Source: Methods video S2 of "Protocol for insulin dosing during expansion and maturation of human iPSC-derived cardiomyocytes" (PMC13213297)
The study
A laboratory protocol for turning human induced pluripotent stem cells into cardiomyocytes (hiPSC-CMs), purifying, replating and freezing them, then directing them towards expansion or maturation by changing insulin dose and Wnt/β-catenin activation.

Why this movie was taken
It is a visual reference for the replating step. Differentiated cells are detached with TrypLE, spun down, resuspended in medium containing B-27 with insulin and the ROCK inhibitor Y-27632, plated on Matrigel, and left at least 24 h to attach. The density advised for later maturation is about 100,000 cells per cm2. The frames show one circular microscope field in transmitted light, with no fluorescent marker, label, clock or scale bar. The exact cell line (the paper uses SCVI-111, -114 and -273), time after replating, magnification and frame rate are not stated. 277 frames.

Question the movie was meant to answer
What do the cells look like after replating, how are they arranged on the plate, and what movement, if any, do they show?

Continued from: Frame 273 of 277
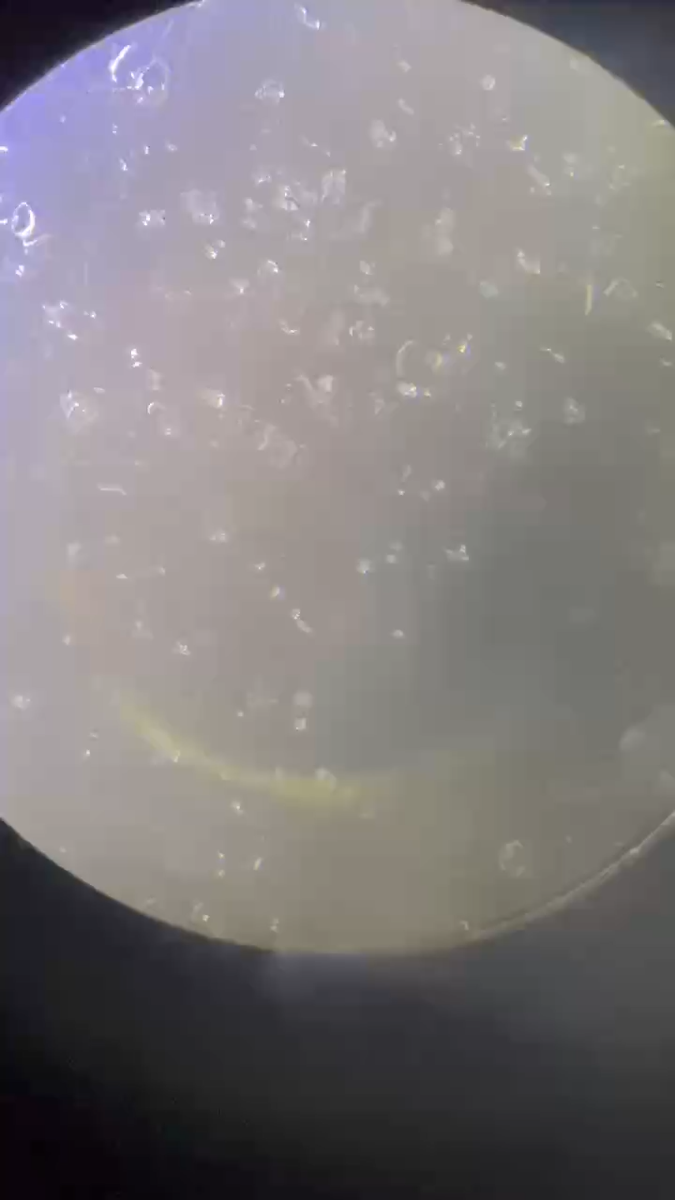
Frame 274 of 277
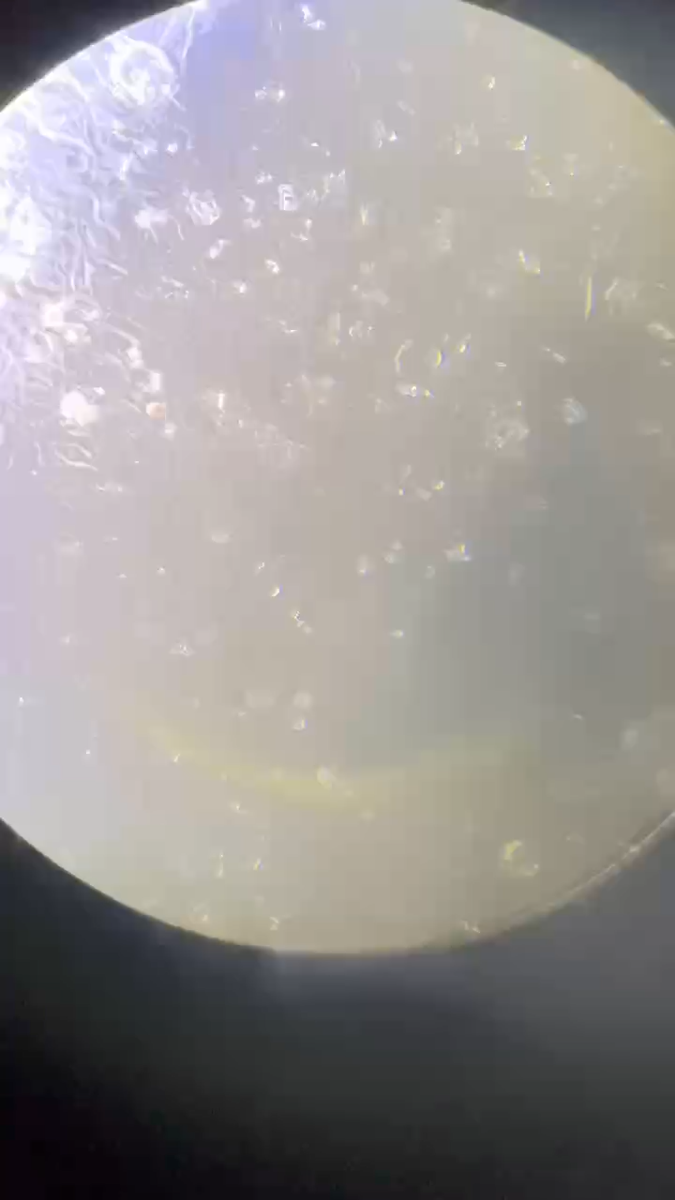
The sheet is still attached, and part of it comes back into view in this single frame. Near one margin, slender, wavy cells reappear packed side by side near a large, granular rounded body at the rim. This is not the curved group seen earlier, which lies on the other side of the field and remains hidden; it is part of the strongly beating region near the far rim. Cells could not reattach, elongate and align in one frame, so this is direct support for the reading that the sheet stayed in place while phase contrast was lost. Elsewhere the spread cells remain hidden, although the field is brighter there too, so local contrast matters more than light level.

The returning cells also give context to some isolated shapes. The arcs near that margin at frame 273 now prove to be edges of the rounded body beside those cells, and nearby bright clumps lie among or on the sheet rather than on bare Matrigel. Whether that rounded body is alive remains open.

One frame of recovered cells, partly overexposed, cannot show how the beat that had begun before the blackout is progressing.

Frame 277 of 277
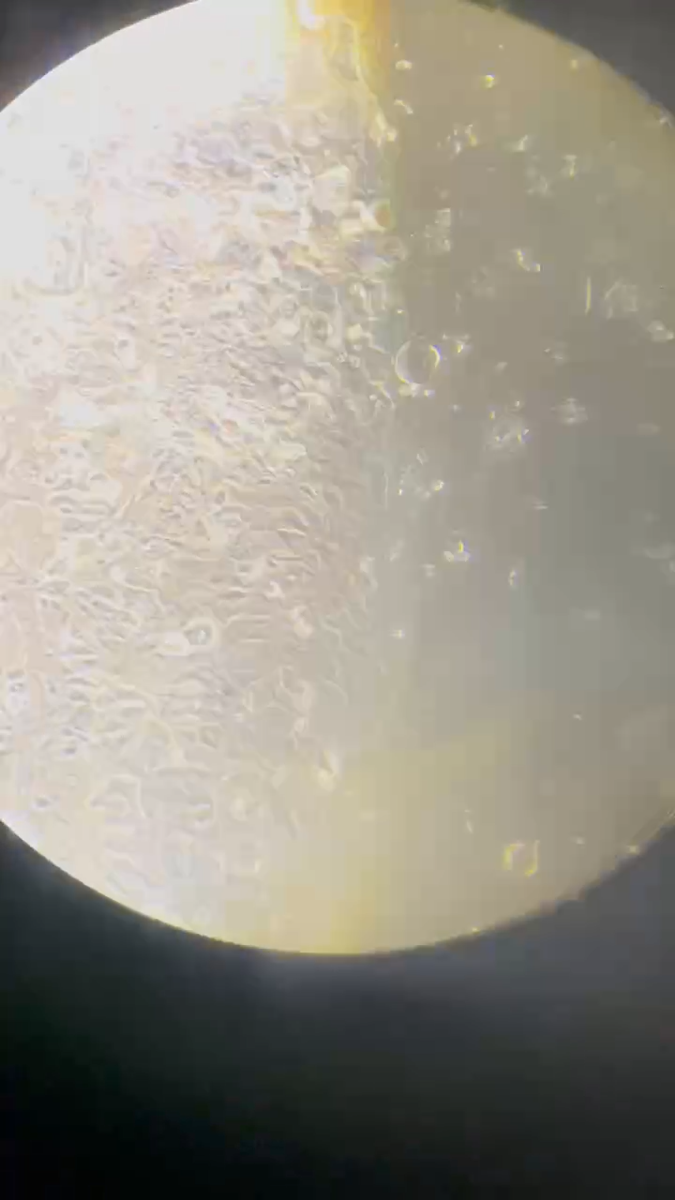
The sheet has stayed attached: its packed, wavy and polygonal cells come back into view across about half the field within three frames, far too fast for cells to respread or rejoin. The boundary sweeps across cells already in place, most abruptly at frame 275 and then further through the middle by 277, so phase contrast is returning, not a migrating edge. Beyond it the sheet is probably still present but hidden.

The paired arcs beside the boundary become a nearly complete ring at 277. They mark the large clear body seen at frame 191 with a small refractile one against it. It looked mottled inside then, so its present emptiness is optical, and it swung with each beat, so it is held in the sheet. A swollen or rounded cell fits, though a trapped vesicle or bubble is not excluded.

Overall, the movie shows a nearly continuous, attached sheet that beats regularly, with eight onsets about 33–34 frames apart and movement spread across most of the field. The last frames are too distorted to follow the final beat. Which cells contract and which are only pulled, the true rate in seconds, and viability remain unresolved.

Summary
Replated hiPSC-cardiomyocytes rebuild tissue in steps. Integrins grip Matrigel, the ROCK inhibitor limits contractile blebbing and death, and insulin supports survival. From other work, cadherin and gap junctions then let force and current pass between cells, and calcium-driven sarcomere shortening makes a coupled sheet beat.

Here, attachment was already advanced at frame 1: polygonal, spindle-shaped and curved, aligned cells formed a nearly continuous sheet, with rounded cells and granular clumps among or on it. The sheet beat throughout. One contraction was ending as filming began, and others started at about frames 30, 64, 98, 131, 164, 198, 231 and 265, each lasting about 14 frames before a pause of about 19. The shifts were small, typically under a thousandth of the field's width and about four thousandths at the liveliest site, which makes them easy to miss by eye. Spreading and junction repair usually take minutes to hours, so the movie records their result rather than the process.

Marginal cells faded and returned in place around frames 48–89 and 251–262. At frames 268–270 the spread cells vanished while clumps stayed put; packed cells reappeared in part of the field at 274–277. This fits phase contrast failing and returning over an attached sheet, not detachment or an excitation wave.

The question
The movie answers most of the question. Appearance and arrangement are clear at frames 1, 54 and 191: the cells are mostly spread and crowded into a nearly continuous but uneven layer, with polygonal groups, elongated curving groups, and scattered rounded cells and clumps. Which cells are cardiomyocytes cannot be told from shape.

The movement is regular, near-synchronous beating. Onsets were 33–34 frames apart, about 54 beats a minute if filmed at 30 frames per second; another hiPSC-CM monolayer averaged about 58 (PMC12646587). About four-fifths of the patches followed moved at least three times as much during beats as at rest, and most of the clearly moving ones started within two frames of each other. Neighbours moved in different directions, and the edge of the field did not move with the beat, so this is not camera motion. Movement was strongest toward the far rim and weakest around the spindle-shaped cell.

Shared timing suggests electrical coupling but does not measure it, and pulled cells cannot be separated from contracting ones. Another hiPSC-CM culture needed 3–5 days to form a synchronous sheet (PMC7511828), but the time after replating here is unknown. Frames 269–277 cannot be used to follow the last beat.

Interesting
1. Each beat has two parts: many sites jerk one way at onset and are then drawn another way before recovering (clear around frames 97–111 and 131–144). Groups contracting after different delays could pull on the same cells in turn; fast and slow contraction phases occur in another sheet (PMC7511828). I am confident of the movement, not its cause. Calcium imaging with motion tracking at a higher frame rate would test it.

2. Polygonal cells and the spindle-shaped cell move much less than the far half of the sheet in every beat. They could be non-myocytes, weaker myocytes or cells held more firmly by the matrix. Cardiac troponin T with a stromal marker, on the same tracked field, would separate these.

3. A granular mound and its fan of processes move with each beat, the fan being drawn toward the mound (frames 164–178), and a large clear body nearby swings with the sheet. The mound could contract or be a passive load; the clear body could be a swollen cell, vesicle or trapped bubble. Live/dead, membrane and nuclear dyes with calcium imaging at 37 °C would test both.

